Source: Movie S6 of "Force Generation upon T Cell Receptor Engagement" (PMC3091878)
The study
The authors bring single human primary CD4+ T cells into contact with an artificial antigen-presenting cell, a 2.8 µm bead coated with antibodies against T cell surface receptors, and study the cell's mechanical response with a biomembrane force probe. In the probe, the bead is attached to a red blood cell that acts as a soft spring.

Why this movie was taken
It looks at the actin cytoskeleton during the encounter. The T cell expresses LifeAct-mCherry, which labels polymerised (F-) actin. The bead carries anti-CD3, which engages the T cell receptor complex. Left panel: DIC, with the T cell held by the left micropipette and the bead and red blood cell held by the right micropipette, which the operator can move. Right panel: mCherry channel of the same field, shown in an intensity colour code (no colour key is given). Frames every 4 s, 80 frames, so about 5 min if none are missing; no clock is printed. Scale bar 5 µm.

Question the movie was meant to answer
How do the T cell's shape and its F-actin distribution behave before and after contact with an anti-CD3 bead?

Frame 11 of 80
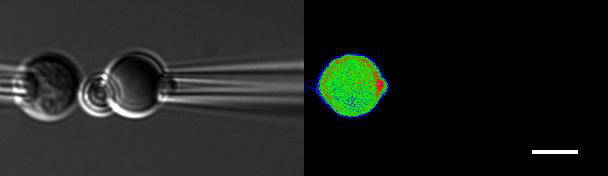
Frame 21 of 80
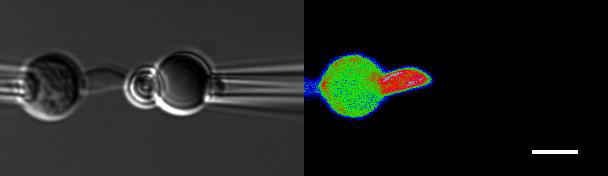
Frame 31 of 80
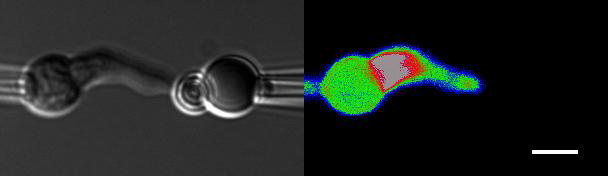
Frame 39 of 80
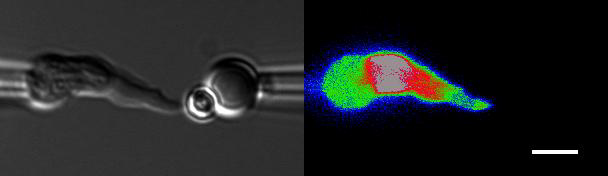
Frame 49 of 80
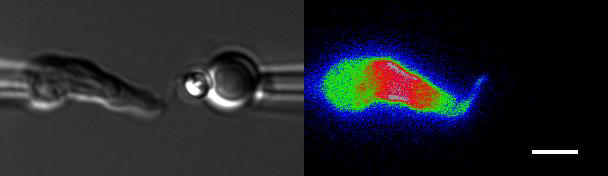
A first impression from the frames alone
The strongest F-actin jumps from the bead end to a sharply bounded block at the protrusion base, about 5 µm or more from the antibody. Seen: at frame 21 LifeAct-mCherry fills the protrusion. By frame 23 a much stronger block sits at its base, the middle has dimmed and a separate smaller patch stays at the bead end. The block grows to frames 34-37 and keeps an almost straight edge against the dimmer, thicker cell body, so thickness alone cannot explain it. Established: TCR-driven actin is usually described as assembling at the contact. Inference: the base could be a second assembly zone (for example formin-driven cortex), a collecting point for rearward flow halted at a collar, or a myosin-compacted ring that drives contents forward. The sharp rear edge suggests a boundary that limits exchange with the body cortex. The block reaches the top of the display range, so its inner profile and apparent flatness are unreliable.

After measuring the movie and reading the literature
Brightest F-actin sits at the protrusion's base
In one filmed T cell pushing a finger toward an antibody-coated bead, the strongest F-actin signal shifts within about 8 seconds from an even fill of the finger to a block around its base, several micrometres from the bead, and lasts about two minutes; why it sits there is untested.

The deciding tests, a volume marker, unsaturated z-stacks, photoactivation and inhibitors, cannot be run on this file. What follows is one cell, 1 of 1 anti-CD3-only LifeAct movies.

After touching the anti-CD3 bead, the cell grows a finger that at frame 21 is about equally bright at base and bead end (0.78 and 0.79 of the display range). Two frames later the base reads 0.99, the middle 0.58 and the bead end 0.75. Counting raw top-class colours gives the same answer: 1% of base pixels at frame 21, 40% at frame 23, none in the middle or outer third. The clipped area peaks near frame 36 and is gone by 55. So for about two minutes the strongest F-actin signal is at the neck, not at the antibody.

It is not simply thicker: the block is 3.6 um wide at frame 23 against 6.8 um for the dimmer body. Its rear edge is about as steep as the cell's own border, correcting my first, blunter estimate. One measurement stays against a simple reading: total signal nearly triples while the body does not dim, and I found no description of the image processing. Comparisons within a frame are therefore safer than those between frames.

What is it? Once clipping eases, in frames 41-53, the walls outshine the core by 7-18%, while the body shows no such excess. A fixed tube in Fig S5 has dense F-actin ending sharply at the cell body. That fits a proximal actin sleeve. But frames 20-23 show little or no wall excess, frame 36 shows the reverse, and focus changed at frame 39, so I put the sleeve at about 45% for the reported window. Fig S5 is also dense up to the bead, so it does not repeat the base maximum. DIC shows grainy cytoplasm coming to fill the zone, with no consistent order relative to actin. Local assembly, left-behind or flowing actin, and myosin compaction are all untested; a closing ring is disfavoured because the region widens.

The anti-CD18 movie has no protrusion; with both antibodies the maximum stays near the bead in a short cup. Movies S2, S5 and S9 carry no actin label.

The paper reports a 'dense F-actin tube' and prints the block in Fig 6A without remark. Actin at necks is known in leader blebs, and a second central pool in confined leukocytes. I rate this a new case of a known kind, of modest interest.

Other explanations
1. Thickness, focus or spill from the body. For: wide-field likely; block widens as it grows. Against: block narrower than the dimmer body and bright by frames 22-23. About 10% as whole cause.

2. Display artefact. For: clipping, narrow 130-185 window, total not conserved. Against: base exceeds middle within single frames and in raw colour classes. Explains the flat top. About 10%.

The next three are mechanisms under a real enrichment; none was tested:

3. Tip-made actin left behind or flowing back to the neck. For: the base stays while the tip advances; neck enrichment of myosin and actin is known in leader blebs. Against: no moving band resolved at 4 s. About 35%.

4. Second assembly zone at the base, perhaps answering cytoplasm entry. For: base rises in place. Against: no consistent actin-versus-grain order. About 30%.

5. Myosin-compacted closing ring. For: neck position. Against: block region widens, 3.0 to 5.7 um in frames 22-36. About 15%.

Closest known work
PMC3091878 (source, opened): same cell; reports a dense F-actin tube and prints the block in Fig 6A without comment.

PMC8253594 (opened at passages), nearest outside: melanoma leader blebs with cortical actin flow, myosin at the neck, and actin accumulating at the neck when cofilin-1 is inactivated. Same: actin gathering between protrusion and body. Differs: confined cancer cells, blebs, no antibody bead.

PMC12307229 (opened at passages): confined dendritic cells, and primary activated T cells, form a central F-actin pool behind the front. Same: a second actin pool away from the front. Differs: response to external compression.

PMC4796365 (abstract only): Arp2/3 actin around the nucleus of dendritic cells in constrictions. PMC6599028 (abstract only): forces patterned at the immune synapse.

Left as new: the base maximum and its timing in a bead-induced T cell protrusion, in one cell.

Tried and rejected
Withdrawn after rechecking: that the rear edge is blunter than the cell border; that early frames show a hollow sleeve; that actin clearly precedes the grain. Rejected: pure thickness; tip patch sliding to the base (no moving band); tight grain-to-block lock (r=0.44). Changing gain: body noise gives no sign of it, but the non-conserved total remains unexplained. S9 opened as a last check: elongated cells between beads, no actin label, so no test. Searches 22-24, 28-30, 34-37 covered only openly licensed titles and abstracts; nothing on a base F-actin block in bead-induced T cell protrusions.

